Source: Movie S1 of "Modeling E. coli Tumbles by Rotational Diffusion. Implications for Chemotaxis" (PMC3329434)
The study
E. coli swims in straight runs separated by brief tumbles that change its direction. The authors track swimming bacteria in uniform medium and in chemical gradients, and film single mutant bacteria at high magnification, to study how a cell's orientation changes during tumbles.

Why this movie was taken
In wild-type cells, long tumbles are rare. The authors therefore used the "tumbler" strain CR33 (deleted for CheZ, derived from RP437), a mutant known to tumble all the time. The cell carries a GFP plasmid (green shows the cell body; flagella are not labelled). It is in liquid (LB or enriched M9; which one is not stated) between two coverslips 100 µm apart, at 22 °C. Single panel, fluorescence microscopy, 100× objective, 50 frames per second (20 ms apart if every frame is kept). Image width 5 µm; no clock is printed. The opening frame carries drawn x and y axes and a magenta arrow marking the angle ψ of the cell's major axis, obtained by fitting an ellipse to the cell image. The dark outline is probably the detected cell contour.

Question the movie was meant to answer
How does the orientation of the cell in the image plane change over time?

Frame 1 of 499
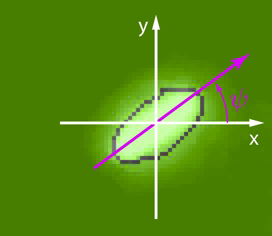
The system is one E. coli cell, a rigid rod turned by several helical flagella, each driven by a reversible rotary motor in its envelope. In wild-type cells, motors turning counterclockwise gather the filaments into a bundle that pushes the cell forward. When phosphorylated CheY (CheY-P) binds the motors, some switch to clockwise, the bundle loosens and the body turns: a tumble. CheZ normally removes the phosphate from CheY. Without it, CR33 should keep CheY-P high and its motors strongly clockwise-biased, stretching a normally brief tumble into a lasting state. The experiment asks how the body axis, ψ, wanders under this uncoordinated flagellar forcing. Thermal motion also rotates so small a body, so flagellar action would have to show as turning faster than passive diffusion allows.

For now the cell's GFP-filled cytoplasm appears as a single elongated body, with ψ about 35° and an outline roughly 2 µm long and 1 µm wide, the width probably exaggerated by blur. This clear elongation suggests that the rod lies largely in the image plane, with little tilt in depth. Its two poles look alike, so the axis is defined but front and back are not. Tumbling is inferred from the genotype; one frame cannot show rotation, and the flagella are unlabelled.

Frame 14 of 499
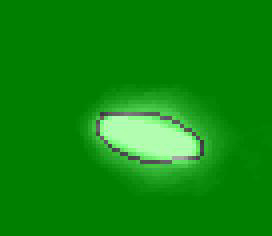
The cell is turning without travelling, as expected when its flagella fail to form one propulsive bundle. Its axis first tips up to just over 40°, then reverses and swings clockwise past the x axis to about −13°, roughly 55° in 0.22 s if every frame was kept. Meanwhile the body centre shifts only about 0.3 µm; a typical E. coli run at about 20 µm/s would cover several micrometres. The outline stays about 2 µm long, so this is mostly rotation within the image plane.

The swing is uneven: two turns of just under 20° in 40 ms, with slower phases between them. Thermal rotation of a body this size should give at most about 10° in 40 ms and 20° over the whole swing. The motion therefore looks faster than passive, though one swing cannot exclude a large thermal fluctuation. Probably the unequal, changing pushes of separate flagella exert a net torque that briefly persists in one direction; the unlabelled filaments leave this untested.

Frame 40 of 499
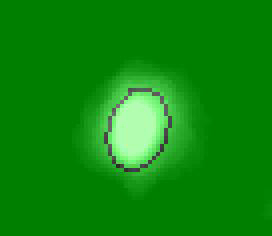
The cell reverses its in-plane turn while pitching out of the image plane, so the tumble reorients it in three dimensions. It holds near −12°, then turns clockwise within the plane to about −45° in 0.1 s, its outline still about 1.7–1.85 µm long. Over the next 0.16–0.2 s the outline shrinks to about 1.35 µm and becomes almost round. A rigid rod cannot contract that fast, so one pole must be rising and the other sinking, probably to a tilt of roughly 60–70°; blur makes this approximate. Passive rotation would typically give about 20° in that time, which strengthens the case for flagellar torque.

As it tips, the axis swings back counterclockwise, by about 30° in 80 ms before the outline becomes nearly round. It continues through 0° and jumps from about +10° to +64° in 40 ms, reaching roughly +72° at about 1.6 µm, still tilted. This jump in ψ overstates the real turn: when a rod stands nearly on end, its projected axis is poorly defined and a small wobble can swing it widely. The body centre again moves only about 0.3 µm in 0.5 s, so thrust still seems to cancel while torques do not.

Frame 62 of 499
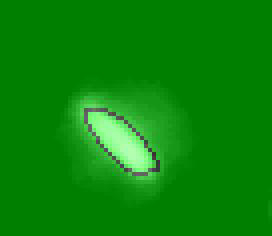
The cell comes back down into the image plane while still turning counterclockwise, so the reversed rotation persists as the pitch relaxes. Its axis swings from about 72–80° to about 135° in 0.44 s, mostly steadily. The outline lengthens from about 1.6 to 1.85 µm and narrows from about 1.2 to 0.75 µm, as the high pole sinks or the low one rises. Its GFP signal ends dimmer than when the rod first lay flat, so the cell has probably also shifted slightly in depth; flattening alone, with less cytoplasm along the line of sight, would not explain that.

Thermal rotation should give about 30° in this time, so a turn near 60° again favours flagellar torque without proving it. The sense of the torque has held since the cell began to pitch. The centre moves only about 0.4 µm, no more than diffusion could produce.

An axis at 135° equals −45°, so the cell has regained its orientation from before the pitch. If the counterclockwise path through the steep phase was real, this is a half-turn and the poles have swapped. It remains unproven, because the poles look alike and the nearly end-on phase hid their identity.

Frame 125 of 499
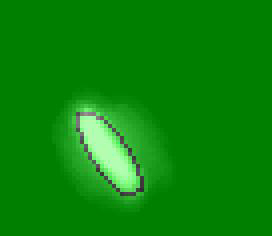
The cell makes a second excursion out of the image plane, then starts a fast counterclockwise turn, so flagellar torque acts on both pitch and in-plane angle. After drifting to about 149° and back to about 140°, its outline shortens from about 1.75 to 1.2 µm within 0.2 s and its GFP signal brightens: the rod tips until it is nearly end-on. It reappears near 0° and lies flat there, about 2 µm long, within another 0.3 s.

From 0° the axis then turns counterclockwise to about 125° in 0.5 s, with a burst from about 15° to 90° in 0.2 s. Thermal rotation would give about 25–30° over the whole turn and 15–20° in the burst. The outline stays at least 1.6 µm long and clearly elongated, so the poles can be followed and the direction is secure. This is the strongest evidence yet for active torque. What the steep phase before it did to the axis remains uncertain.

The centre ends only about 0.3 µm from its starting point after 1.26 s, little even for free diffusion; weak coverslip contact remains possible, but the cell is clearly being reoriented without thrust.

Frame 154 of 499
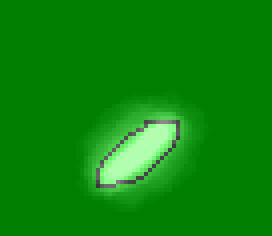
The cell carries its counterclockwise turn past half a revolution, showing that uncoordinated flagella can drive rotation that persists, not only brief jerks. Its axis moves from about 125°, through 180° (level with the x axis), to the equivalent of about 220°, roughly 95° in 0.58 s. It turns fastest early, at about 20–25° in 0.1 s, then settles to about 13° per 0.1 s without lasting reversal. Since the rod lay flat along the x axis it has turned about 220° in 1.1 s, and its poles exchanged places on the way.

The outline stays near 1.8–2.0 µm, so the rod remains nearly flat and its poles can be followed. Unlike the earlier steep phases, this leaves little doubt about direction or size. Thermal rotation would typically give about 40° in 1.1 s, so a net flagellar torque of one sense is the likelier cause, although motor direction cannot be seen.

Both poles sweep in opposite directions, so the cell is not pivoting on a pole pinned to glass. Its centre drifts about 0.5 µm, which argues against image recentring yet remains within diffusion: it turns without effective thrust.

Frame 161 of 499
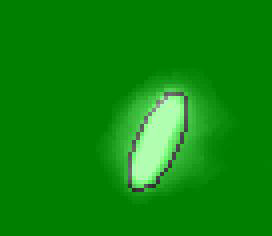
The cell keeps rotating in the same direction, so the one-way turn outlasts a second. Its axis moves counterclockwise from the equivalent of about 220° to about 247°, roughly 27° in 0.14 s. This step alone barely exceeds the 15–20° expected thermally, but it extends the turn to nearly 250° in 1.2 s, against about 45° from passive rotation. A persistent flagellar torque therefore remains the likelier cause. The advance is uneven, with backward steps of only a few degrees, which could be thermal jitter or outline error superimposed on that torque.

The outline stays near 1.9–2.0 µm, so the rod is still nearly flat. Both poles move, again arguing against a pole stuck to glass. The centre shifts about 0.4 µm, latterly oblique to the long axis rather than along it. Diffusion could produce this, and nothing suggests a flagellar bundle driving a run.

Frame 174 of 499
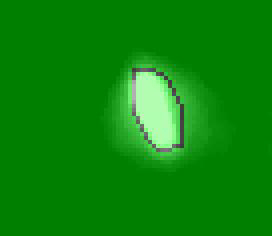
The cell carries its one-way turn through more than three quarters of a revolution, so the turning bias has persisted for about a second and a half. Its axis advances counterclockwise from the equivalent of about 247°, through 270°, to about 290°: some 43° in 0.26 s, against about 20° expected thermally. Since it lay flat along the x axis it has covered about 290° in 1.5 s, near 200° per second, where passive rotation would typically give under 50°. This strengthens the case for sustained flagellar torque, probably an unequal set of filament forces that changes slowly. ψ alone conceals the half-turn in which the poles exchanged places, so a tumble this long can reverse the cell and carry it well beyond.

The outline stays near 1.9–2.0 µm, then shortens to about 1.7 µm and broadens at the very end, suggesting a new tilt, if it persists. The centre shifts about 0.5 µm, largely along the body axis; weak net thrust is possible, but diffusion suffices, and a run would cover about 5 µm.

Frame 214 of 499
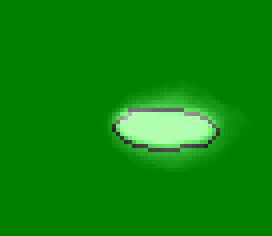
The cell's one-way turn ends: the axis backs up clockwise as the rod pitches steeply out of the image plane, so the tilt that began during the turn was real. Within 0.1 s of its furthest advance the axis falls back nearly 30°, against 10–15° expected thermally, while the outline is still clearly elongated. By 0.26 s the outline has shortened from about 1.7 to 1.25 µm and become nearly round; it then lengthens to about 2 µm over 0.4 s as the rod flattens. A tilt change of some 60° on the way down exceeds the 25–30° expected thermally. Probably the net torque shifted from turning within the plane to pitching as the separate flagella changed their pushes.

The rod reappears near −25° to −35°, hesitates there, then turns counterclockwise to about 0°, the last 24° in 0.1 s, a step thermal motion could nearly explain. This would extend the earlier turn only if the poles kept their identity, which the near-end-on phase hides. The centre shifts just 0.4 µm in 0.8 s: the cell is again reoriented in three dimensions without a run.

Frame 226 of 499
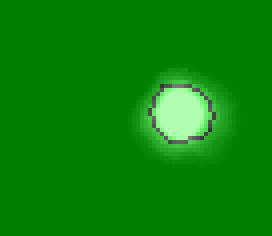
The cell rears out of the image plane for a fourth time, so strong pitching keeps recurring in this long tumble. In 0.24 s its outline shortens from about 2.0 to 1.25 µm and becomes nearly round, implying a tilt of roughly 65–75° from a nearly flat start. Passive rotation would typically give about 20°, so flagellar torque is again the likelier cause. The pitch comes in steps: a fast phase in the first 80 ms, a pause of about 40–60 ms, then a second quick shortening. Separate filaments that briefly reinforce and then oppose one another could produce this, though thermal kicks could add to the unevenness.

ψ stays near 0° during the first phase, then falls to about −25 to −30°. Because the rod is already steep, this turn is less certain than the pitch, and at the end its axis is barely defined. The centre moves about 0.4 µm, within diffusion, with no sign of a run.

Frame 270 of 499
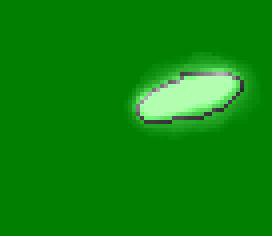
The cell drops out of its steep pitch into a second sustained one-way turn, this time clockwise, so persistent rotation recurs in this tumble without a fixed direction. It stays nearly end-on for about 0.18 s, then flattens over the next 0.14 s, its outline lengthening from about 1.3 to 1.7–1.8 µm with the axis near −42°. From there it turns steadily through −90° to the equivalent of about −164°: roughly 120° in 0.58 s, against about 30° expected thermally. The outline lengthens further to about 2 µm, so the poles can be followed and the direction is secure.

The rate stays near 200° per second, smoother than the earlier jerks, suggesting a nearly constant net flagellar torque. Its reversed sense could mean the filaments' balance has changed. Alternatively, the same body-fixed torque would look reversed if the cell flipped over while steep; roll and pole identity were hidden then. The centre moves about 0.6 µm during the turn, still within diffusion and with no run.

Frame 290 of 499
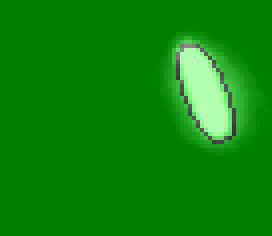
The cell carries its clockwise turn past half a revolution, so this torque has kept one sense for about a second. Its axis advances from the equivalent of about −164° to −248°, roughly 85° in 0.40 s, against about 25° expected thermally. The outline stays near 1.9–2.1 µm, so the rod remains nearly flat and its poles can be followed. They had exchanged places about 0.84 s into the turn, and the total is now near 205°. ψ alone repeats every 180° and hides this reversal, although a single long tumble can clearly produce it.

The speed is less constant than before: it falls to about 150° per second, rises above 300°, then eases. Probably the filaments' combined push fluctuates without changing sign. One flagellum stuck to the coverslip could also spin the body, but the body turns about a point close to its middle, and the repeated steep pitching and the earlier drift make this less likely. The centre shifts only about 0.3 µm, so thrust still largely cancels.

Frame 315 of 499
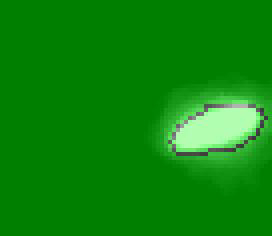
The cell carries its clockwise turn almost to a full revolution before the rotation stalls, so this flagellar torque lasted about 1.4 s but may now be weakening. Its axis moves from the equivalent of about −250° to −346° in 0.42 s, roughly 95° against about 25° expected thermally. Since flattening near −42° it has turned about 300°, where passive rotation would typically give under 50°. A tumble this long can therefore do more than reverse the cell: it can bring it back towards its starting direction.

The turn stays near 200° per second, quickens to about 350°, then gives way to a reversal of about 5° over 80 ms. Probably the filaments' pushes have come briefly into balance, though thermal jitter could produce so small a reversal.

The outline stays near 1.85–2.0 µm, so the rod remains nearly flat. Its centre drifts steadily by about 0.7 µm, first roughly along the axis and finally across it, within diffusion and unlike a run.

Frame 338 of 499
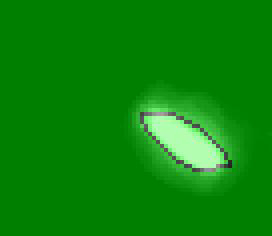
The cell's stall proves brief: it backs up, then turns clockwise again, so the suggested weakening of the flagellar torque did not last. Its axis first moves counterclockwise by about another 14° in 80 ms, for a total backtrack near 20°, roughly what thermal motion alone could give. It then swings clockwise from about +28°, through the x axis, to about −34°: some 60° in 0.38 s, against about 25° expected passively. The turn starts near 160° per second, peaks around 250°, then eases to about 100°. Probably the filaments' pushes balanced for a moment, then regained their earlier bias; a brief opposing torque is also possible.

The outline stays about 1.9–2.0 µm long, so the poles can be followed. Since flattening near −42°, the cell has turned about 350° net in 1.9 s, returning almost to that direction. Net displacement therefore understates how much this long tumble rotated the cell. Its centre shifts about 0.6 µm, within diffusion and without a run.

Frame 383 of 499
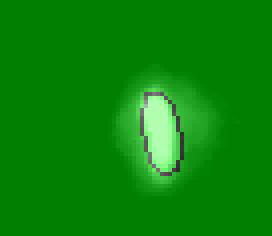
The cell completes a full clockwise revolution, then pitches steeply out of the image plane, so its torque changes axis rather than disappearing. The axis turns from about −34° to −57° in 0.14 s while the outline stays near 1.8 µm, long enough to follow the poles past their starting direction. It reaches about −70° as the outline shortens to 1.4 µm, and by 0.6 s the outline is round and about 1.1 µm across: the rod stands nearly on end. Tilting some 60–70° exceeds the roughly 30° expected thermally.

The first one-way turn also ended in a steep pitch. Probably the flagella's pushes changed; alternatively, the body rolled about its long axis, carrying a body-fixed torque out of the plane.

The rod then partly flattens, to about 1.5 µm within 0.14 s, and its axis moves from about −60° to −80°. This last step is within thermal range, and pole identity is lost again. The centre shifts only about 0.5 µm, without a run.

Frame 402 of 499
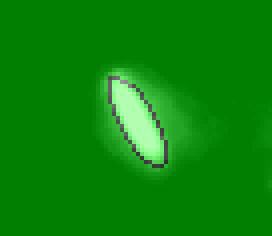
The cell settles back into the image plane and reverses its in-plane turn, while still short of a sustained rotation. Its outline lengthens from about 1.6 to 1.9 µm as the rod flattens. The axis first moves clockwise from about −82° to −103° over 0.1 s, then swings counterclockwise to about −72° in the next 0.1 s and slows near −60°. The whole return, about 40° in 0.28 s, is roughly twice the 20° expected thermally, so flagellar torque is likely here though a single swing does not prove it; the flattening is within thermal range.

The earlier change of turning sense was hidden by a steep phase, but this one happens with the poles traceable, so an end-over-end flip does not explain it. Probably the flagella's balance shifted, the body rolled, or thermal motion outweighed a weak torque.

The centre shifts about 0.4 µm in the last 0.18 s, oblique to the axis; a run would cover over 3 µm.

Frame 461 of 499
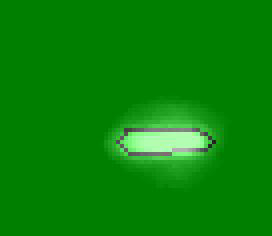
The cell enters a third sustained one-way turn, counterclockwise again, so the reversal just before it was probably its start. Its axis moves from about −60° through the x axis to the equivalent of about 180°, some 240° in 1.18 s against about 45° expected thermally. It averages about 200° per second, near the rate of the clockwise turn, with a slower phase around +10° to +45° and a burst of nearly 50° in 0.1 s late on.

The outline shortens twice to about 1.4–1.5 µm. The first time GFP is dim, so defocus contributes; the second time it is bright, so the rod is moderately tilted, and it then regains about 1.9 µm. The rod is never seen near end-on, so its poles have probably exchanged places, which ψ alone conceals.

Because this change of sense began without an end-over-end flip, a shift in the flagella's balance or a body roll is likelier. Turning the body this fast needs only a small fraction of one motor's known torque, consistent with mostly cancelling pushes. The centre shifts about 0.6 µm, without a run.

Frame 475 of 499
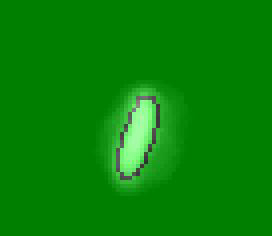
The cell continues its third one-way turn towards a full revolution, with no sign that the torque is fading. Its axis advances counterclockwise from the equivalent of about 180° to about 254°: some 75° in 0.28 s, against 20–25° expected thermally. It never backtracks, and its rate, roughly 200–300° per second, is slightly above this turn's earlier average. Since about −60° it has covered some 315° in 1.46 s, so the filaments' imbalance has probably kept one sense relative to the image plane.

Wild-type tumbles, known to last typically 0.1–0.2 s, would span only a small part of such a turn. If their torques are similar, the angle turned should grow with tumble duration, although this mutant need not match them.

The outline shortens gradually from about 1.85 to 1.55 µm, suggesting modest tilt, but dimming GFP may also shrink it; the poles remain traceable. The centre shifts about 0.5 µm, within diffusion; a run would cover over 5 µm.

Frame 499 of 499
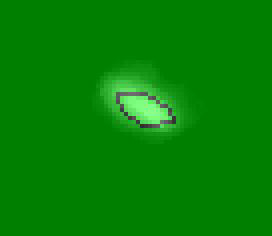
The cell completes a third sustained turn of more than a full revolution and is still rotating counterclockwise when the movie ends. Its axis advances from the equivalent of about 254° to about 330°: some 75° in 0.48 s, against 25–30° expected thermally. The turn slows near the vertical, then quickens to about 200° per second, and since about −60° it totals some 390° in 1.94 s.

The outline shortens from about 1.6 to 1.2 µm as one pole blurs more than the other. The rod is probably tilting again, though dimming and defocus shrink the contour too. The centre shifts about 0.5 µm, again without a run.

Across the movie, long one-way turns, pitches and reversals suggest flagellar torques that persist for about 1.5–2 s or more before their balance changes or the body reorients. Reorientation would then be directed at first and randomised only over longer times, though this is one mutant cell with unlabelled flagella.

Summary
An E. coli tumble occurs when clockwise motors break up the flagellar bundle, so separate filaments turn the body instead of driving a run. Without CheZ, CR33 should keep CheY-P high and prolong this state; motors and flagella are unseen here. Over about 10 s (if every frame was kept), the cell rotated in three dimensions without a run. It first jerked clockwise, reversed and twice pitched steeply (0–1.8 s). It then turned counterclockwise by about 290° (2.0–3.5 s), backed up, and pitched nearly end-on around 3.7 and 4.5 s. A clockwise turn of slightly over one revolution followed (4.8–6.9 s), interrupted by a 15–20° backtrack. After another steep pitch near 7.3 s, it reversed at about 7.8 s and turned counterclockwise by over 390° until the end, apparently tilting again. The body turned about its middle while its centre wandered no faster than by diffusion. The long turns greatly exceed estimated thermal rotation, so unequal flagellar pushes are the likely cause.

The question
In-plane orientation changes in long one-way turns, each averaging about 200° per second, separated by pauses, reversals and pitching. It neither jumps to a random new angle nor simply jitters. While the poles can be followed, the typical angle turned grows almost in proportion to time, from about 37° in 0.2 s to about 190° in 1 s, whereas a purely diffusive axis would grow with the square root of time. Frame-to-frame jitter around this drift is only about 4°. One sense lasts about 1.5–2 s or more, so orientation probably randomises only over longer times. Frames 100–175, 241–345 and 388–499 show the turns; 33–36, 86, 187, 226 and 365 show tilts where ψ becomes unreliable. The movie answers partly: the angle is clear while the rod lies flat, but ψ hides pole exchange and full revolutions unless the poles are followed. One mutant cell cannot establish the statistics, the cause or wild-type behaviour.

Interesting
1. Two sustained turns gave way to steep pitching, and the third ended with a probable tilt. Body roll may carry a body-fixed torque out of the plane, or the filaments' balance may change. The sequence is fairly certain, its cause is not. Three-dimensional tracking with one pole and one side marked, plus labelled flagella, would separate these.

2. The turning sense changed although CheZ loss should keep motors mostly clockwise. Rare motor switches, filament shape changes or filament contacts could shift the balance. I am confident of the reversal near 7.8 s, unsure of its origin. Fast imaging of labelled filaments would test this, with non-rotating motor mutants as the thermal control.

3. This cell turned typically about 20° in 0.1 s and 37° in 0.2 s within the plane, below the average wild-type change of direction of roughly 57–68° (PMC8291660) for tumbles of that length. Out-of-plane turning is missed, so this is tentative. The mutant may tumble more weakly. Alternatively, much of a wild-type turn may arise as the bundle re-forms and flexible hooks let the filaments swing round, as one model proposes (PMC8291660); a cell that never re-forms its bundle would lack that step. Comparing three-dimensional body rotation and swimming direction in both strains would test this.

